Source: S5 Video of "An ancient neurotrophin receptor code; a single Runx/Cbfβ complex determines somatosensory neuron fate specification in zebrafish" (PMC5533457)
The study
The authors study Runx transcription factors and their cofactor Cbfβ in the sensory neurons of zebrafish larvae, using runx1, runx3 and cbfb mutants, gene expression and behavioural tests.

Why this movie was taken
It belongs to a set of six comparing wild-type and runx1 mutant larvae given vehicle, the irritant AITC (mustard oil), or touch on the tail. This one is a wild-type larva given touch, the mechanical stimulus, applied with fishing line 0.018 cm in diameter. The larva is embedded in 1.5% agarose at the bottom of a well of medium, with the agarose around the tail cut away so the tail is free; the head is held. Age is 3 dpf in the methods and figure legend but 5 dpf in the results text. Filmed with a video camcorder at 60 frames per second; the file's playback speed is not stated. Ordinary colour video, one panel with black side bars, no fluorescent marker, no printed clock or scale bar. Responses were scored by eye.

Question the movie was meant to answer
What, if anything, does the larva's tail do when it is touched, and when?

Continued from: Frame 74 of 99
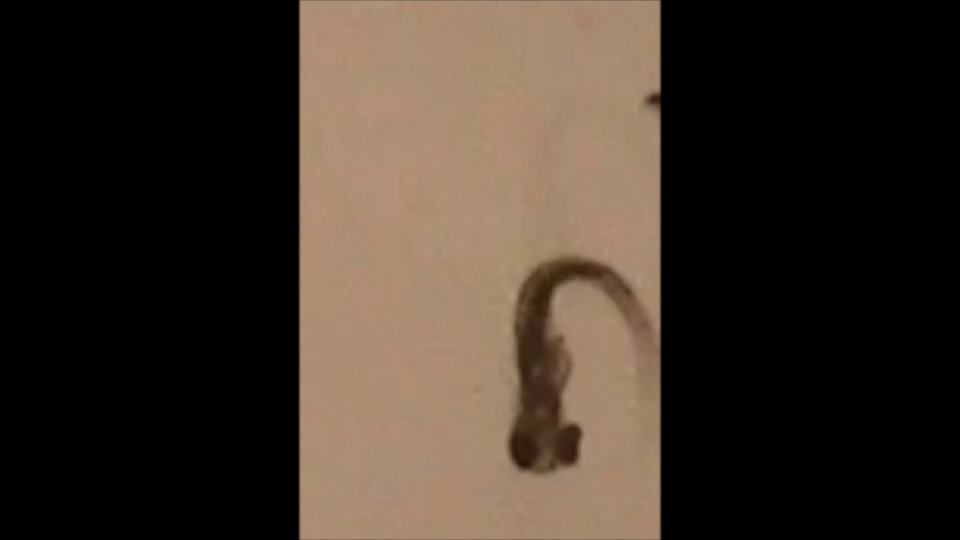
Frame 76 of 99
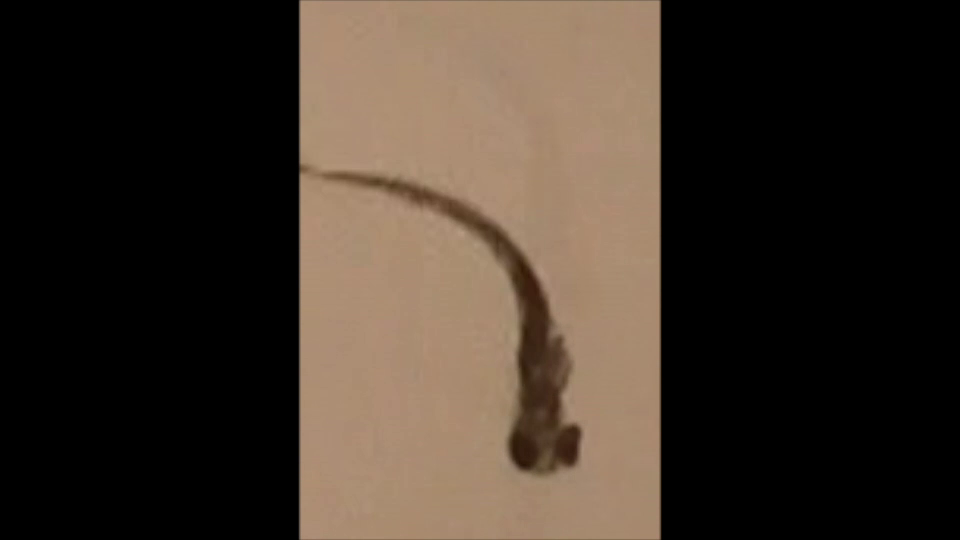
The larva switches sides yet again: within one frame step it goes from the deep C toward the touched flank to a large bend away from it. Recoil would carry the tail only to about straight, so the opposite myotomes have probably contracted. The fishing line has left the field, making renewed touch an unlikely cause and favouring spinal and hindbrain rhythm that outlasts the stimulus.

The bend starts as an S, tight in the near tail while the far tail still curves the other way. It then opens into a longer arc reaching farther back, as a tailward wave would, with drag adding to the lag. This weakens my suggestion of struggling, because in other work larval struggle waves travel from tail to head.

The tail is now sharper and changes less in this last step, so it is probably near its turning point or slowing. One step cannot tell whether the bout is ending.

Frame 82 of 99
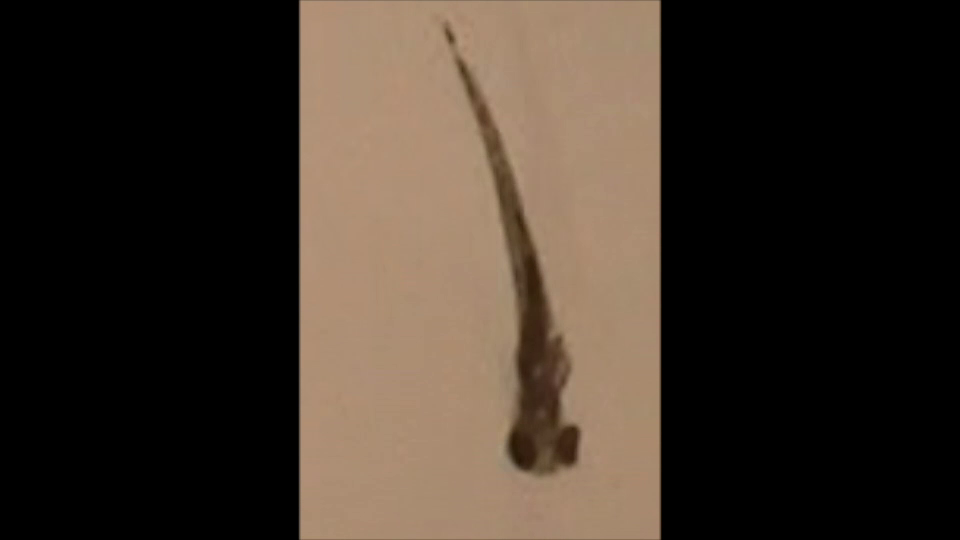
The larva's motor bout is probably ending: the tail unbends gradually from its last large bend away from the touched flank, without switching sides. Earlier beats carried it from one side to the other within a frame step or so. This return takes six steps, starting slowly, speeding up, then slowing again as the tail nears the body axis, which answers the last note's doubt about whether the bout was finishing.

The whole arc opens smoothly, with no S-shape or new bend travelling tailward. Spinal rhythm drive has therefore probably fallen, letting the contracted myotomes relax while elastic recoil of notochord, muscle and skin straightens the body and water drag prevents overshoot. Weak contraction on the touched flank could still help.

A shallow lean remains, from fading muscle tension or incomplete recoil. With the fishing line gone, the bout stops without any visible new stimulus, as expected if central activity outlasts a touch only briefly.

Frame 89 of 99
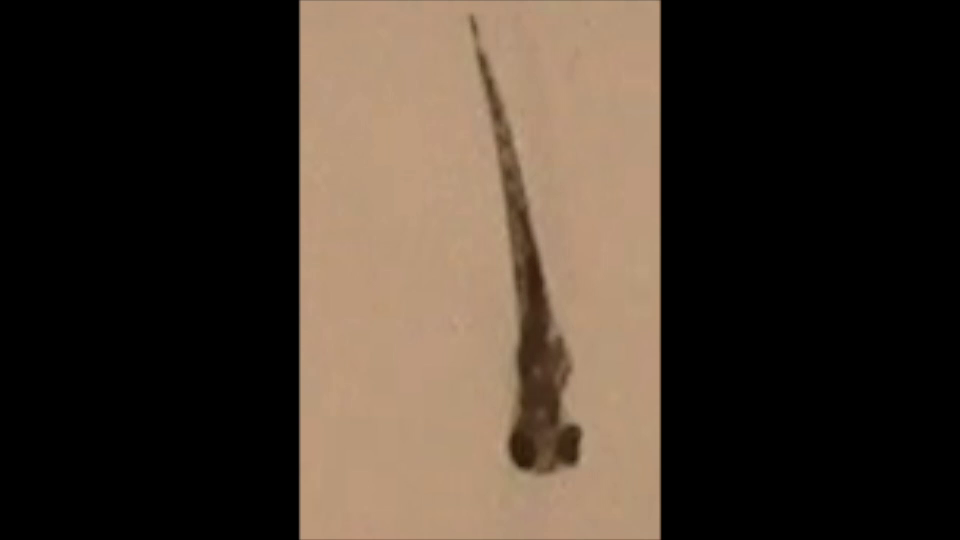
The larva produces no further beat and settles toward rest, which supports the earlier reading that its motor bout has ended. The tail creeps the same way throughout, its shallow curve opening until the body is almost straight. It never crosses to the touched flank or sends a new bend tailward. Seven frame steps now move the tip less than one beat did in a single step, though near-identical neighbouring frames make any pause within this creep unreliable.

The lean noted last time was therefore still unwinding. Elastic recoil of notochord, muscle and skin probably does this, slowing because its restoring force shrinks as the bend opens and water damps the rest. Fading tension, perhaps in slow muscle fibres, could also delay the return, and the movie cannot separate the two.

A slight bend away from the touched side remains. Motor neurons have probably fallen nearly quiet, but this says little about whether the sensory and escape circuits have recovered enough to respond again.

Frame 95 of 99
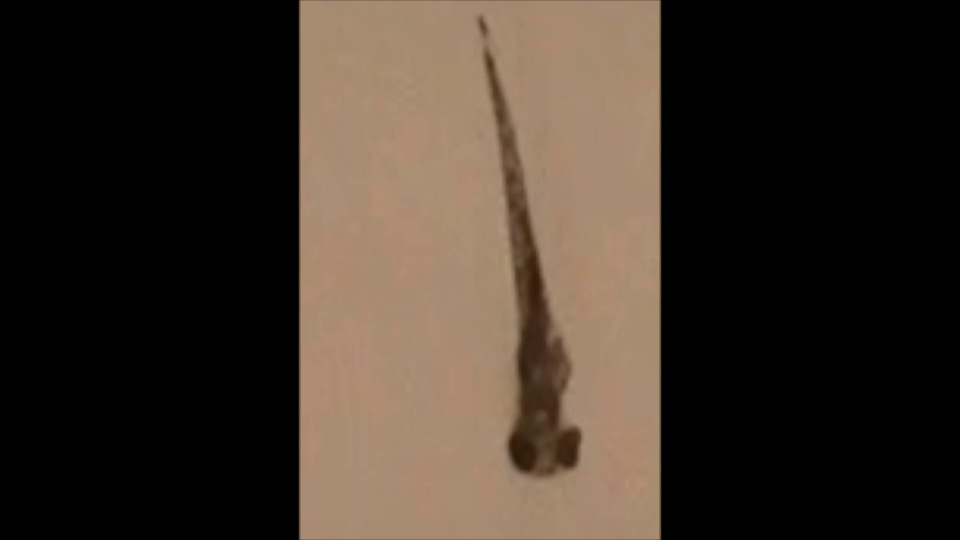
The larva stays quiet and is now almost back at its resting posture. Its tail tip creeps a little further toward the body axis, mostly in the first few frame steps, and then barely moves. No new beat starts and the head stays still. This slowing continues the earlier trend and fits passive recoil running out against water drag, though slowly fading muscle tension could still contribute.

The larva has now gone more frame steps without a beat than the bout itself lasted, so the spinal rhythm has probably stopped rather than paused between beats. In other work, such bouts end as excitatory drive fades and inhibition builds up, but nothing here distinguishes these. The field, which had brightened by about a tenth while the tail unbent, falls back to its starting level, from lighting or exposure, so this is too small and too recent a change to serve as a test of the larva's vision.

The touch therefore evoked a brief, two-sided bout followed by recovery, while the earlier approaches without clear contact evoked nothing visible.

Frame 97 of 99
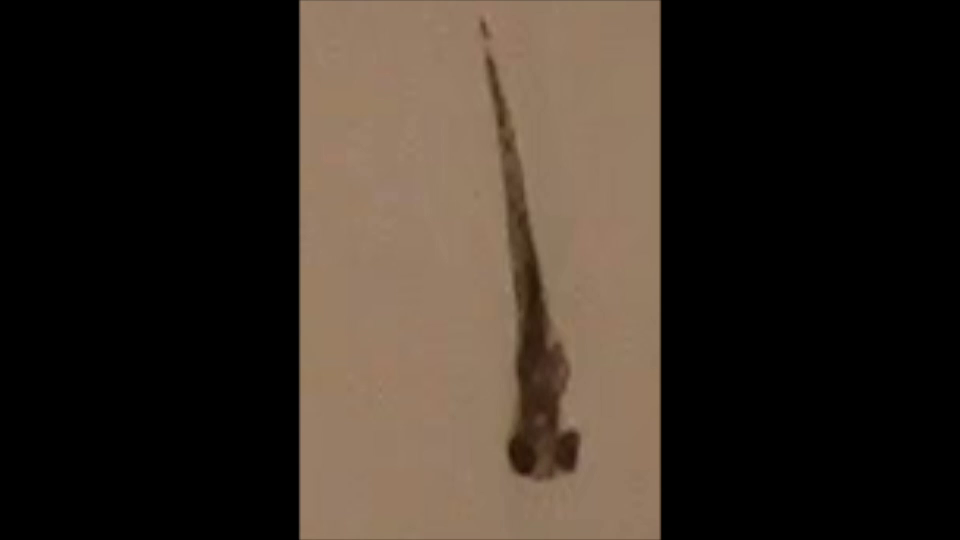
The larva stays at rest, with no new beat in its trunk or tail, so the motor circuits that drove the bout remain visibly silent. Head and tail tip shift together by a small amount while the body keeps its shape, which points to movement of the camera or dish rather than muscle contraction. The slow unbending is no longer distinguishable, so recoil has probably almost finished and any remaining muscle tension is too weak or too steady to show.

The field now darkens below its starting level, perhaps from exposure or a video fade rather than the lamp. In other work, larvae answer a sudden loss of light with a large O-bend turn (PMC10727501), but only after some hundreds of milliseconds, so a few frames without a bend say little about vision. Nor does this quiet show whether the touch pathway has recovered, since no second touch tests it.

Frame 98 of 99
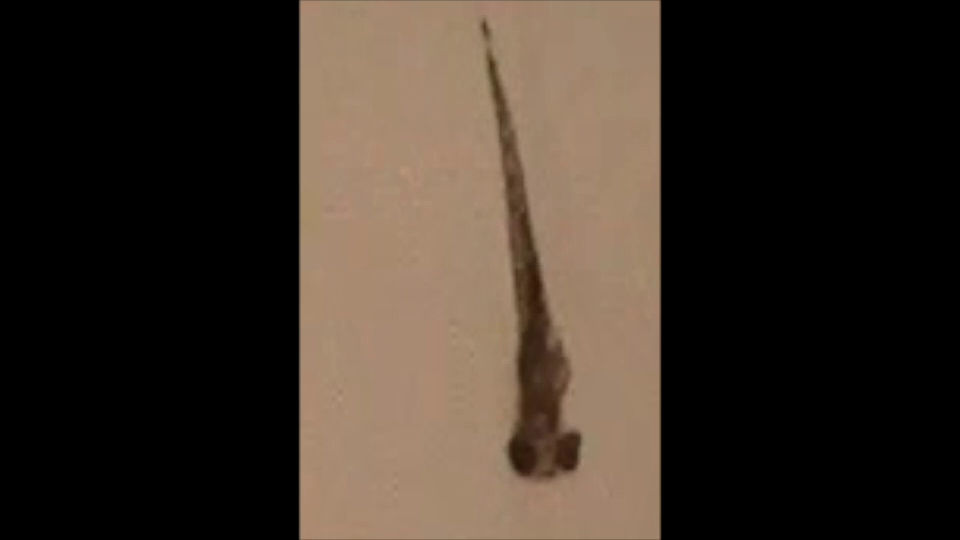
The larva stays at rest: its trunk, tail and head keep the same posture, with no one-sided myotome contraction and no measurable further unbending. The spinal rhythm that drove the bout therefore remains without visible output, and any leftover muscle tension is too small or too steady to show. The unchanged posture cannot separate fully relaxed muscle from weak, balanced tone on both sides.

The field brightens again, which makes the video fade suggested in my last note unlikely; a brief exposure or lighting fluctuation fits better, so neither change in brightness is a dependable test of the larva's vision.

For this one wild-type larva, the answer stands: the tail stayed still during approach, beat to both sides just after the fishing line crossed the trunk, and then settled. Whether this bout needs Runx1 can be judged only against mutant larvae.

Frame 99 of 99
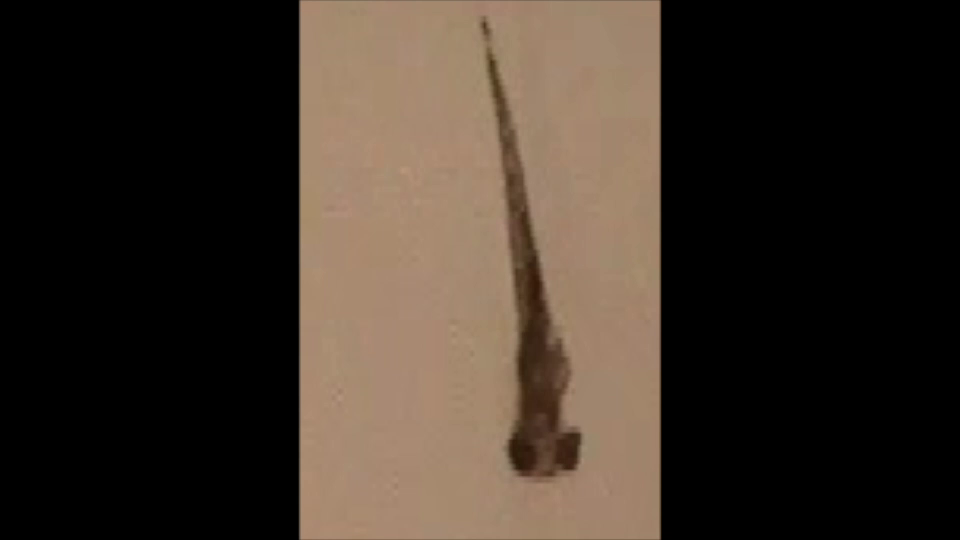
The larva ends the movie at rest, with no beat in trunk or tail and so no sign that its spinal rhythm has restarted. This last frame is practically a repeat of the one before, so it adds no new time in which a beat could have appeared. The probable pectoral fin also keeps its place against the trunk; in other work these fins beat during slow swimming (PMC3281131), but agarose may be holding this one.

The bout was therefore self-limiting: its drive appears to have ended without lasting spontaneous movement in the time filmed. With motor output alone visible, the movie cannot show whether the touch-sensitive endings and escape circuits have returned to baseline, or how reliably other wild-type larvae respond.

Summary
In this wild-type larva, touch appears to become movement through skin sensory endings, spinal and hindbrain circuits, and myotomes that bend the tail. From other work, the sensors are Rohon-Beard and dorsal root ganglion neurons, and crossed inhibition alternates the two sides; only the motor output is visible here.

The larva stayed straight through repeated approaches of the fishing line, including passes within about a third of a trunk width at frames 24-25 and 29. The line first overlapped the trunk at frames 57-58, backed off, and lay right across the mid-body by frame 62; a fast bend away followed at frame 64. The far tail swung back as a faint smear that briefly crossed to the touched side at 66. More large bends away came at 67 and 70, then strong alternation: toward the touched side at 72, away at 73, toward at 74 and away at 75-76. The last beats came with the line clear of the body, so central activity probably outlasted the touch. The tail then unbent gradually (77-82) and settled without another beat, still leaning slightly away at frame 99. Unknown playback speed and repeated frames (17, 34, 51, 68, 85 and 99) prevent reliable conversion to milliseconds.

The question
The tail responds with a brief bout of fast, large bends, first away from the touched side and then to both sides. The movie answers this clearly for this larva: it is straight at frames 1 and 63, bent at 64, beating through 76 and recovering from 77 onward. The timing is only partly answered. The response begins within two frame steps of the full crossing, or seven steps after the first overlap, but a single view cannot show when the line first pressed the skin, so latency is uncertain. Side changes on successive frames are also at the limit of the sampling, so some beats may be missing. Contact is around the mid-body rather than the tail tip. One wild-type larva cannot show how reliable the response is. A companion recording of one runx1 mutant larva shows a similar short bout, bending away the frame after the line lies across its tail and then to both sides, so in that larva loss of runx1 did not abolish the touch response; two larvae cannot show whether its strength or reliability differs.

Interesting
1. The deepest bend came late and toward the touched side (frame 74), after the line had withdrawn. It could be a second escape command, or a rhythmic beat freed from the line's obstruction. I am confident of the bend, not its cause. High-speed filming with a calibrated, instantly withdrawn probe, with and without Mauthner cell ablation, would test this.

2. The larva ignored close approaches and an apparent first overlap with the flank, then responded after the full crossing. This suggests that skin deformation must exceed a threshold, but contact is uncertain. In a companion recording another wild-type larva stays still when vehicle is puffed onto its tail, so moving water alone may not suffice. In other work, several Rohon-Beard cells must be activated together to drive the turn away from touch (PMC4904276), one possible basis for such a threshold. Force-controlled touch viewed from the side, with calcium imaging of sensory neurons and lateral line ablation, would separate weak touch from missed touch.

3. The tail did not fully regain its starting line in the time filmed: at frame 99 the tip still lies about 5% of body length away from its place in frame 1, on the side opposite the touch. It could be lingering slow-muscle tension or incomplete elastic recoil. I am fairly sure of the lean and unsure of its cause. Longer filming with motor nerve recording, and passive bending of paralysed larvae, would distinguish these.

